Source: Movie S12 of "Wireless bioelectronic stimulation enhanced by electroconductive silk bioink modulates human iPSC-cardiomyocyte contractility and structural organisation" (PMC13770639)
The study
The authors make printable, electrically conductive hydrogels from silk fibroin and the conducting polymer PEDOT:PSS, and test them as surfaces for heart muscle cells derived from human induced pluripotent stem cells (SFCi55 line), with or without wireless electrical stimulation (WES) delivered through the dish bottom.

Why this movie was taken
It is one of four calcium movies comparing two hydrogels (SF6PP12 and SF6PP26, with 0.12 and 0.26 wt% PEDOT:PSS), each with and without WES. Here the cells were seeded on top of SF6PP26 and received no stimulation. They were imaged live on day 8, in a region chosen for spontaneous beating, on an inverted epifluorescence microscope. Green is Cal-520, a calcium dye that gets brighter when calcium inside cells rises. Single panel; no clock or scale bar is printed, and the frame interval is not stated. The white "VEED" is a video-editor watermark that changes position.

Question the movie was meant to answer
Does the calcium signal change over time in these unstimulated cells, and how do its timing and regularity compare between separate regions of the field?

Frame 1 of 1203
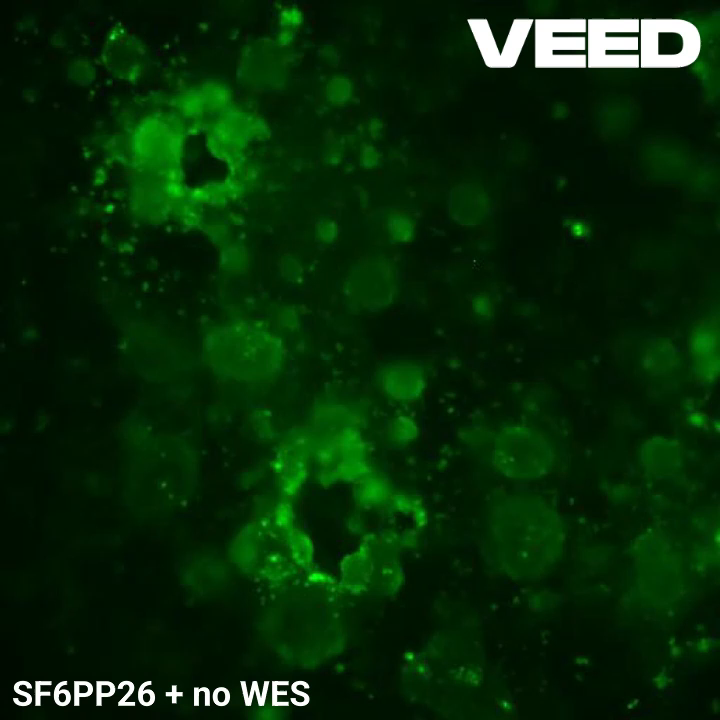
Cardiomyocytes derived from human iPSCs sit on a silk–PEDOT:PSS hydrogel on day 8 without stimulation, so any beat must come from the cells themselves. In hiPSC-derived cardiomyocytes, spontaneous transients need both calcium entry through L-type channels and release from the sarcoplasmic reticulum through ryanodine receptors, with SERCA refilling the store [PMC3069979]. Each cycle should brighten and dim Cal-520. Immature iPSC-derived cells often pace themselves, and gap junctions let one pacemaker drive its neighbours, so the test is whether separate regions fire regularly and together or each keeps its own rhythm.

Here the cells form no continuous sheet. Two clusters ring dark, cell-free or dye-free gaps, while rounded cells or small aggregates lie scattered between them, most with no evident contacts, an arrangement that would probably limit electrical coupling, although thin or out-of-focus bridges could be missed. The large rounded bodies beside the lower cluster are dim, compatible with resting calcium, whereas the oval body between the clusters and several small bodies glow more strongly. These and the bright clusters may hold more calcium, but thicker cell layers or heavier dye loading would look the same. The bright specks may be dye trapped in organelles, debris or very small cells. One frame cannot show whether anything is beating.

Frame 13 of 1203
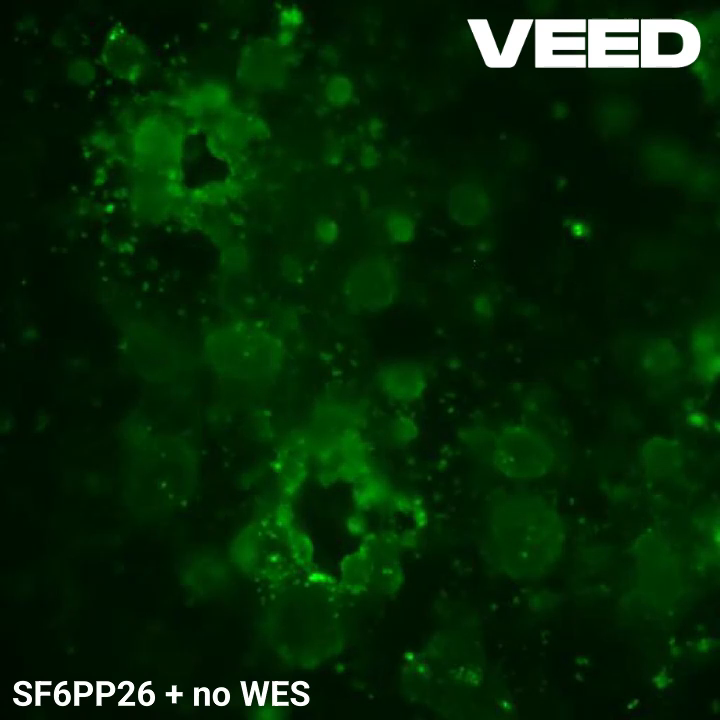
The cells of both clusters are bringing their cytosolic calcium down together, so the movie probably opened on the high part of a transient. Cal-520 fades progressively around both gaps, in the oval body between the clusters and in small bodies beside the lower one. Bleaching or a lamp change should dim everything, yet the large rounded bodies beside the lower cluster and many of the specks hold nearly steady. SERCA and the sodium–calcium exchanger are the likely route of clearance, though the movie does not separate them.

A small body at the lower cluster's inner edge does the opposite: it starts a calcium rise of its own near frame 10, and its signal is about 60% higher by frame 13. It sits against cells that are still clearing calcium, so contact with the cluster does not by itself put it on the cluster's timing. A small body at the outer edge of the upper cluster is just beginning to rise as well.

The shared decline weakens my earlier suggestion of limited coupling between the clusters. A hidden cell bridge could link them, but one overlapping decay without a visible onset could be coincidence.

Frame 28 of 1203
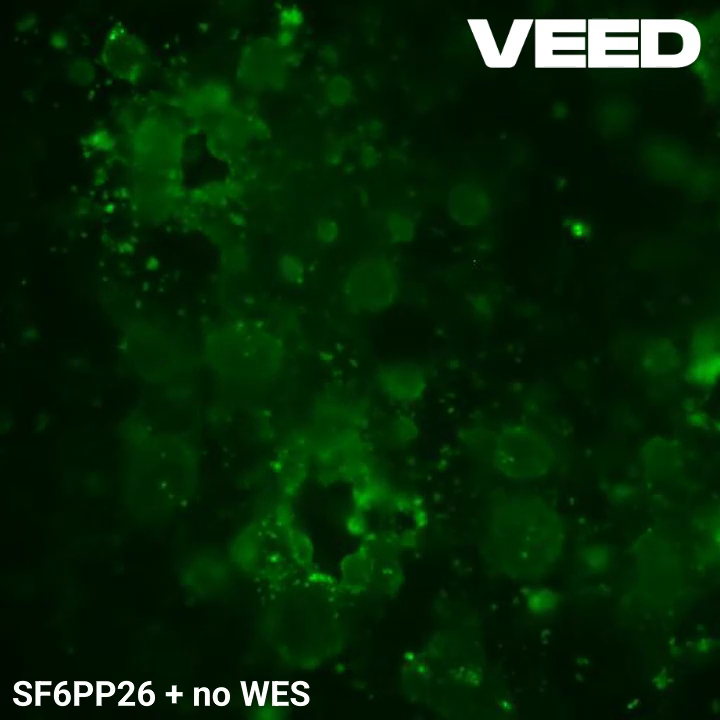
Individual small cells or aggregates are now raising their calcium one at a time while the clusters settle toward rest. Cal-520 keeps falling around both gaps and levels off with no new upstroke. Meanwhile a body at the outer edge of the upper cluster and another below the large rounded bodies brighten early in the interval and stay bright, a body at the field's edge strengthens too, and one between the clusters and another beside the bigger large body light up only at the end. Other small bodies nearby are still fading.

Opposite directions and staggered onsets argue against a single wave or pacemaker driving these cells; they probably release calcium independently, for lack of gap-junction contact. Whether these are cardiomyocyte beats is uncertain: non-muscle or stressed cells can also show slow calcium rises, and repetition would be needed to tell.

The small body at the lower cluster's inner edge reaches its peak near frame 25 and has just begun to fall, so its rise is a brief transient and not a lasting load.

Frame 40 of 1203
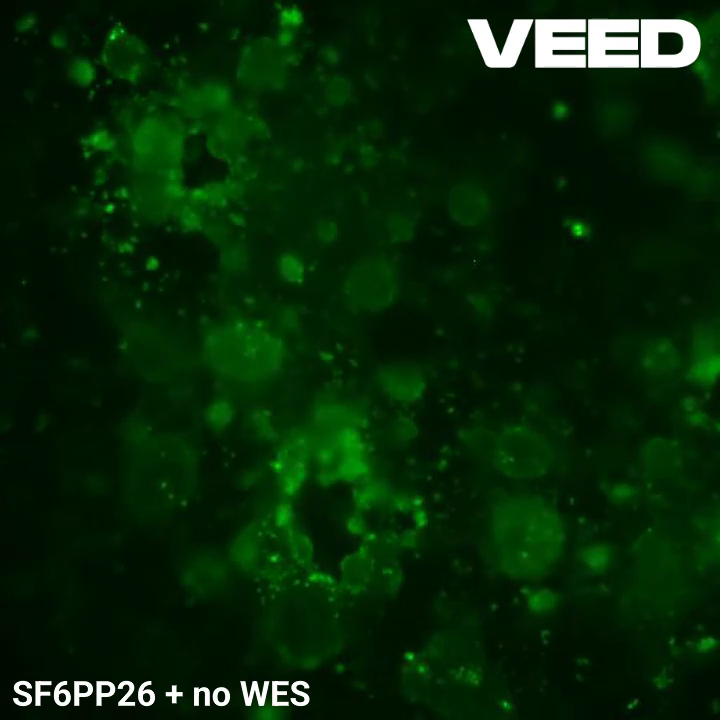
The clusters are firing a new calcium transient, the first cluster onset caught here, so the earlier fading was recovery between spontaneous events rather than run-down. Cal-520 jumps within a few frames after a much slower decline, the asymmetry expected when sarcoplasmic reticulum release outpaces clearance. In the lower cluster only the upper side fires: its flank nearer the large rounded bodies rises first, near frame 37, and the flank across the gap follows about one or two frames later, consistent with spread from cell to cell, although staggered local firing is possible. Both lower rims and the body beneath them stay low, so recruitment of the lower cluster is incomplete.

The oval body between the clusters and then the upper cluster's lobe beside its gap also brighten by the end. A second near-coincidence strengthens the case for a link between them, though two events could still be chance.

One large rounded body now brightens too, while its neighbour stays dim; it can respond, but probably missed the previous event or keeps its own rhythm. Several small bodies rose before the clusters, so my case against a shared driver holds for them, not for the clusters.

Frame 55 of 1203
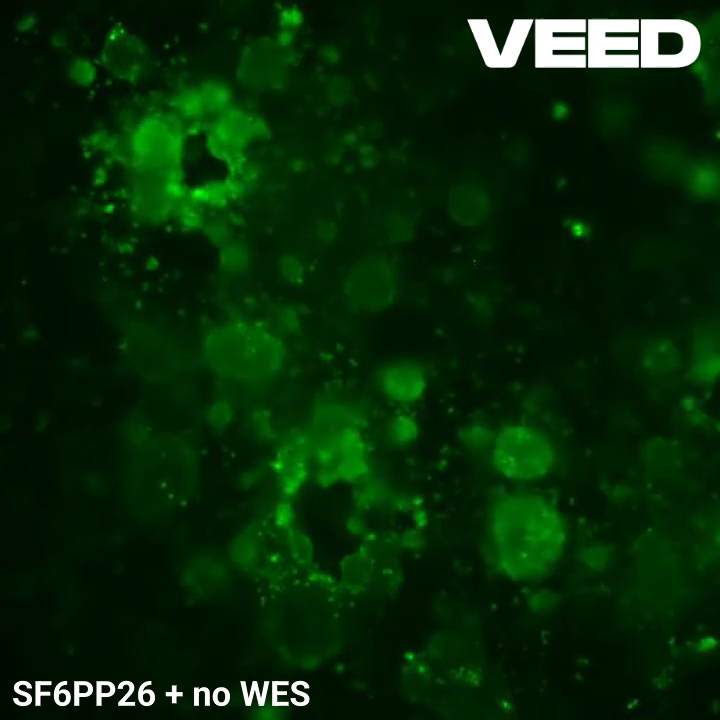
The calcium transient now reaches the whole upper cluster, about three frames after it began in the lower cluster's upper side, so the two regions fire in close sequence. Cal-520 rises all around the upper gap within about ten frames, peaks near frame 52 and is still high. The lower cluster's upper side and the oval body peak slightly earlier and have begun to dim by the end; the lower rims have not fired. Activity could have travelled from the lower cluster through the oval body to the upper cluster by weakly coupled cells, or two independent rhythms could simply overlap; a repeatable lag would favour the first.

The large rounded body keeps filling with calcium, and its dim neighbour fires abruptly about ten frames after it, together with a small body beside it. The neighbour is therefore excitable, and a delay longer than its own upstroke suggests poor coupling or separate pacing. Two small bodies flanking the lower cluster also rise late, together, and stay high.

The small bodies that rose before the clusters, below the large pair and between the clusters, are now fading, so their rises were transient rather than sustained overload.

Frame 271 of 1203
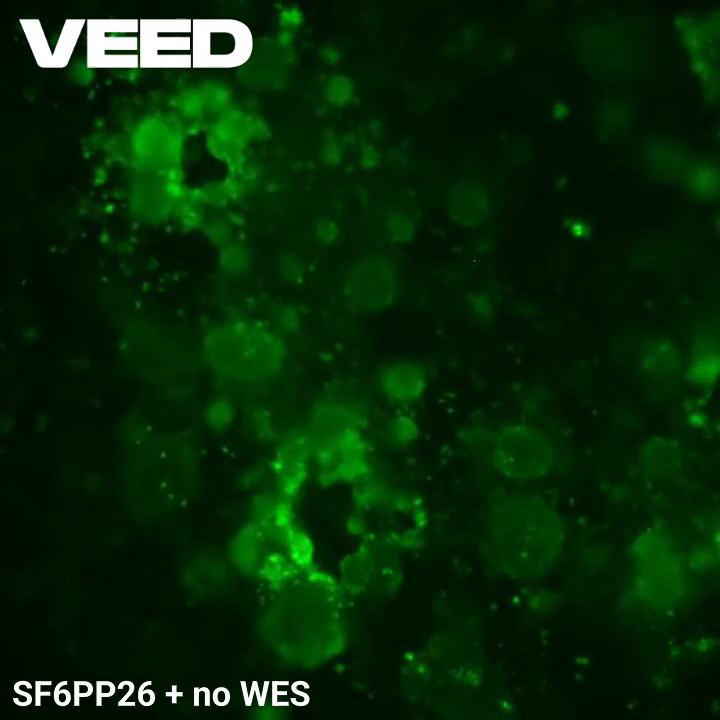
The field now shows several repeating rhythms side by side. The upper group fires four times, 50–59 frames apart: in each event the lower cluster's upper side rises first, the oval body follows within about two frames and the upper cluster three to four frames after the start. This fixed order supports conduction from lower to upper through coupled cells, although entrained pacemakers could look similar.

The lower cluster's rims keep their own times. The far-lower rim, toward the large pair, fires three times about 75 frames apart together with the patch above it that faces the pair. The opposite lower rim also fires three times, 90–100 frames apart, and the rounded body beneath follows it by two or three frames. Their timing against the upper side shifts from event to event, so separate local pacemakers explain them better than one wave through the cluster.

The large pair keeps its order: the bigger body fires, its neighbour and small companion follow by about ten frames, suggesting delayed coupling within the pair. Both now rest while the clusters are high, whereas at frame 55 they were high together, so the pair is not locked to the clusters. A large body near the field's edge fires separately. Activity shows no run-down, but is coordinated only locally.

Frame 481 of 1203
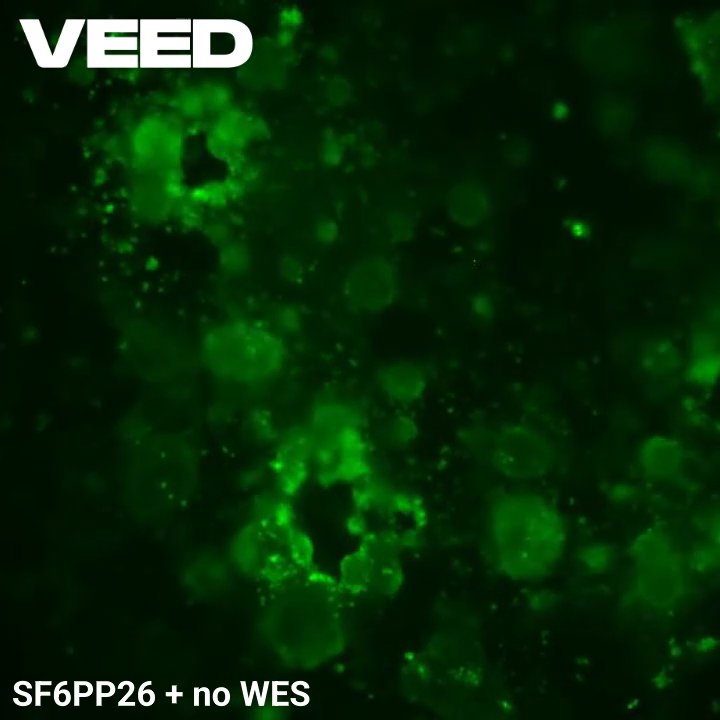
The local rhythms persist and slide past one another. The upper group fires four more times, 51–58 frames apart, always from the lower cluster's upper side through the oval body to the upper cluster within about four frames. Over the same span the far-lower rim fires three times and the opposite lower rim only twice.

In the last round these happen to line up around the gap: the far-lower rim rises first, the opposite lower rim about five frames later, then the body beneath, and the upper side only as these begin to fade. It looks like a relay, but it is not repeated. One round earlier the far-lower rim fired without the opposite rim, and before that the opposite rim trailed it by about 50 frames, while the upper side kept its usual spacing throughout. Independent pacemakers passing through a chance alignment fit this better than a slow wave, though weak interaction between them is possible.

The bigger large body fires about every 88 frames and its neighbour about ten frames after it; in the last event the bigger body is up while the neighbour is still low. Small bodies above and beside the lower cluster rise early and fade independently. Transients remain strong, so the cells sustain spontaneous cycling without synchrony across the field.

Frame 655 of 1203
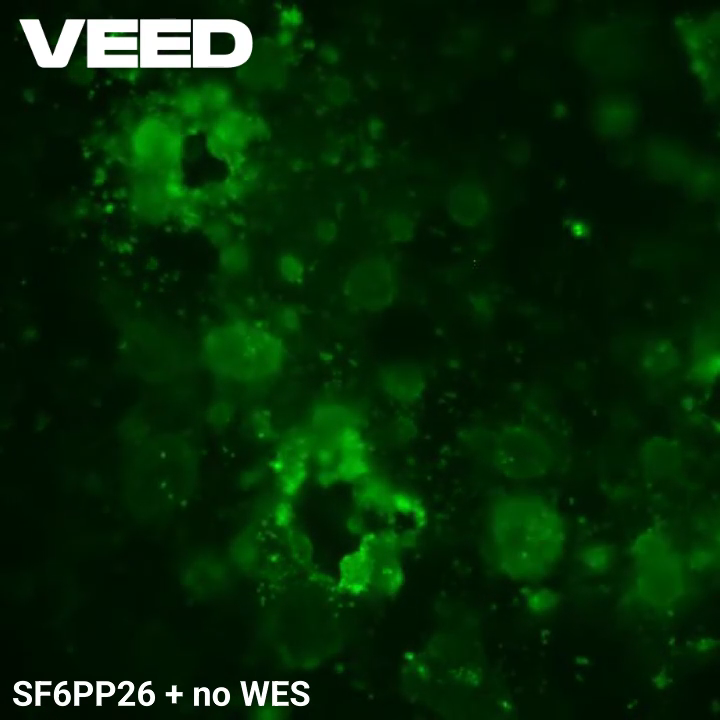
The separate rhythms now fall into a new alignment. From the low, calcium rises first in a patch at the gap's inner edge below the upper side, about 13 frames before the far-lower rim and the outer patch facing the large pair, which fire together. The upper side rises about four frames after that rim, then the oval body, then the upper cluster, all far faster than their decline. The opposite lower rim and the body beneath stay dim in this event because they fired alone some 70 frames earlier. Their longer interval, more than a hundred frames, points to a slower local pacemaker, though intermittent block would look similar.

The upper group fires three times here, 52–60 frames apart, and the upper cluster again lags the upper side by about three frames. This steady delay across events with different neighbours active favours real coupling within the group. The early inner-edge patch may be yet another pacemaker.

The bigger large body again rises late, and its neighbour still rests. The small inner-edge body peaks and fades while the cluster is low, and a body near the field's edge also fires apart from it, confirming independent rhythms. Activity is sustained, but the phase between regions varies from event to event.

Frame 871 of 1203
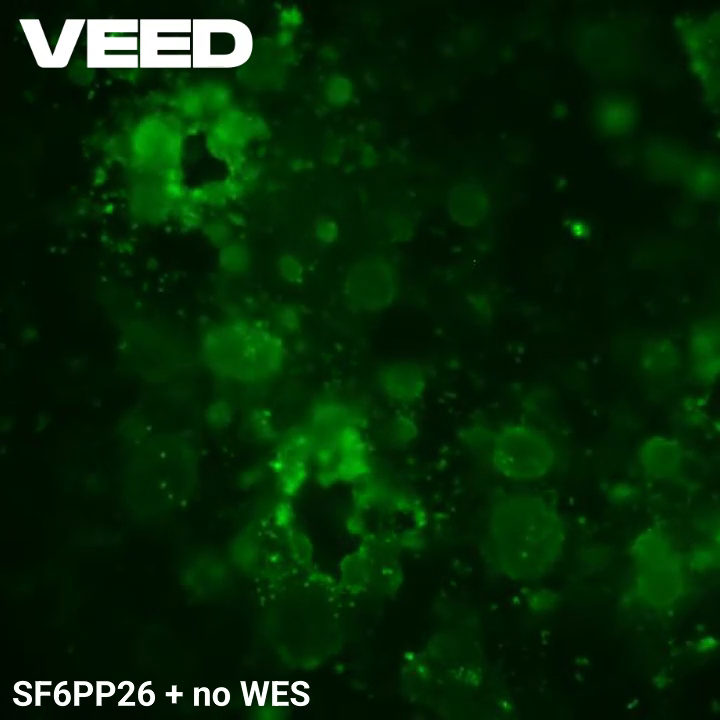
The culture still cycles calcium strongly, with two rhythms drifting apart inside the lower cluster. Its upper side, the oval body and the upper cluster fire four times, 50–56 frames apart, and in the last event decay together and then rise again in the same order within about five frames, so the lower-to-upper spread holds. The far-lower rim and the patch facing the large pair fire only twice. At frame 655 they rose just before this group, but now they fire about 30 and then 14 frames after it, peaking while it is fading and lying dim when it next rises. Separate pacemakers of different period explain this drift; intermittent block between them is less likely.

Before the group fires, a patch on the upper gap's lower edge brightens alone. It has repeated about every 60 frames and now precedes the rest of the ring by some 20 frames, so it is probably a local pacemaker poorly coupled to the cells around it.

The bigger large body twice follows the far-lower rim by about ten frames, and its neighbour fires ten frames later, so coupling or similar pacing may link these three. The opposite lower rim fires twice on its own. Each region repeats without run-down, but the field lacks a common rhythm.

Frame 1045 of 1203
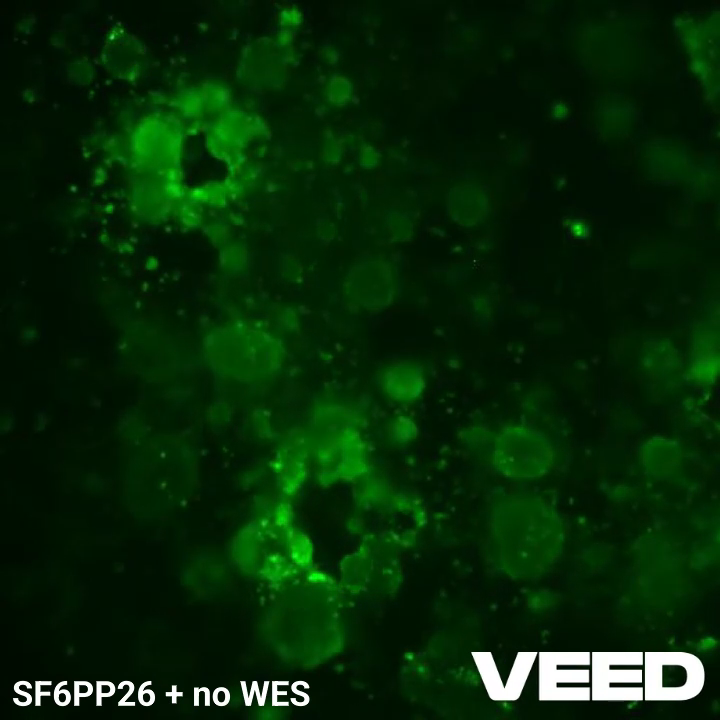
Two sets of cells fire in turn at the end of this interval, each with its own timing, still without run-down. From a general low, calcium rises in the far-lower rim and the patch facing the large pair, about 12 frames later in the bigger large body, and some seven frames after that in its neighbour and small companion, almost together with a rounded body farther toward the field's edge. One round earlier the same order appeared, but that rounded body trailed the neighbour by about six frames, so its place is not fixed. Weakly coupled spread away from the lower cluster is possible, although phase-shifted pacemakers with similar periods would look the same.

The upper side, oval body and upper cluster rise only as this chain starts to clear, in their usual order within about three frames and 55–57 frames after their previous event. The opposite lower rim follows roughly nine frames after the upper side, with the body beneath two frames later. This ends a silence of almost 150 frames, during which the upper group fired twice, so the upper group does not reliably drive that rim. Several small bodies peak and fade while both clusters are low or out of step, so coordination remains local.

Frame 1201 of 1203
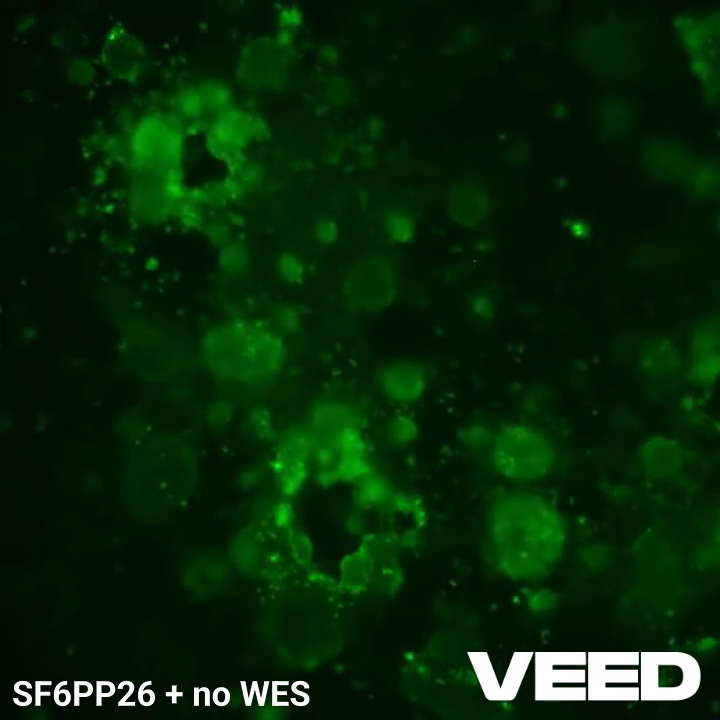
The culture ends as it began, cycling calcium strongly without stimulation but in several local rhythms. As the upper group (upper side, oval body, upper cluster) decays, the lower cluster's opposite lower rim fires, then the body beneath it. The far-lower rim and the patch facing the large pair fire next, as those fade. The upper group rises again only as that rim clears, 50–60 frames after its previous event and again from lower to upper.

The opposite rim skipped the previous upper event entirely and now trails this one by about 13 frames, so it is not following the upper group beat for beat; a slower pacemaker of its own fits better, perhaps nudged by weak coupling. The bigger large body twice fires just over twenty frames after the far-lower rim, against about twelve before, so a direct drive from the rim is also unconvincing. Its neighbour follows within eight or nine frames, as always so far, and that pair remains one of the most repeatable relations in the field.

The rounded body toward the field's edge now fires before the pair, so it is not the end of a chain. Local cells are excitable and persistent, but the phases between groups drift, probably for lack of reliable gap-junction contact across the field.

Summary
The cells generate recurring calcium transients without stimulation, as expected of self-pacing iPSC-derived cardiomyocytes. Cal-520 rises quickly and falls more slowly, consistent with rapid calcium release followed by clearance, although the movie cannot assign channels or pumps.

The movie opens during recovery, and the first cluster onset comes near frame 38. The lower cluster's upper side then fires 22 times, about every 55 frames. In every one of these events the oval body follows within about two frames and the upper cluster after three to five, so these three behave as one coupled group with spread from lower to upper. Across the gap, the opposite lower rim fires only 11 times, from roughly frame 67 to 1150, and the body beneath follows it by two to four frames each time. The far-lower rim and the patch facing the large pair fire together 14 times.

The rims do not follow the upper group. The opposite rim's delay wanders from about 4 to 48 frames, so separate local rhythms, perhaps weakly influenced by neighbours, fit better. The relay seen around the gap near frame 481 was a passing alignment. Peaks fall by only about 5% over the movie, so no run-down is evident.

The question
The signal clearly changes over time, and activity persists throughout. Regularity differs by region. The large pair is steadiest, firing every 85–93 frames; the upper group repeats every 50–60 frames; the far-lower rim varies from about 74 to 96; the opposite rim is least regular, from about 84 to 147, with its longest pause between roughly frames 890 and 1037. Timing is locked within small groups but not between them. Frame 271 shows the upper group and opposite rim high together, frame 871 shows the upper group high with that rim low, and frame 1201 adds the large pair.

The answer is partial. Beat rates need the frame interval, and this movie alone cannot show any effect of stimulation or hydrogel composition.

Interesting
First, the opposite rim fires half as often as the upper side across the same gap, but with drifting phase. Fixed two-to-one conduction block is therefore unlikely, and a separate pacemaker is probable. I am confident of the timing, less so of the cause. Fast voltage imaging, with local pacing of the upper side, would show whether the rim can be captured.

Second, the bigger large body precedes its neighbour in all 14 events, by 7–11 frames. This could be slow coupling or entrained pacing; I am confident of the order. Silencing the bigger body by laser ablation, blocking gap junctions, or staining connexin 43 would test it.

Third, large bodies keep nearly the same outline whether calcium is low or high, their mean radii differing by at most about 3%. Contraction may be weak, poorly transmitted to the gel, or below this resolution, or some bodies may not be muscle. A companion bright-field movie of the same condition does show local rhythmic movement, so contraction is not absent in general. My confidence is low. Simultaneous brightfield and calcium imaging, then troponin T staining, would separate these possibilities.

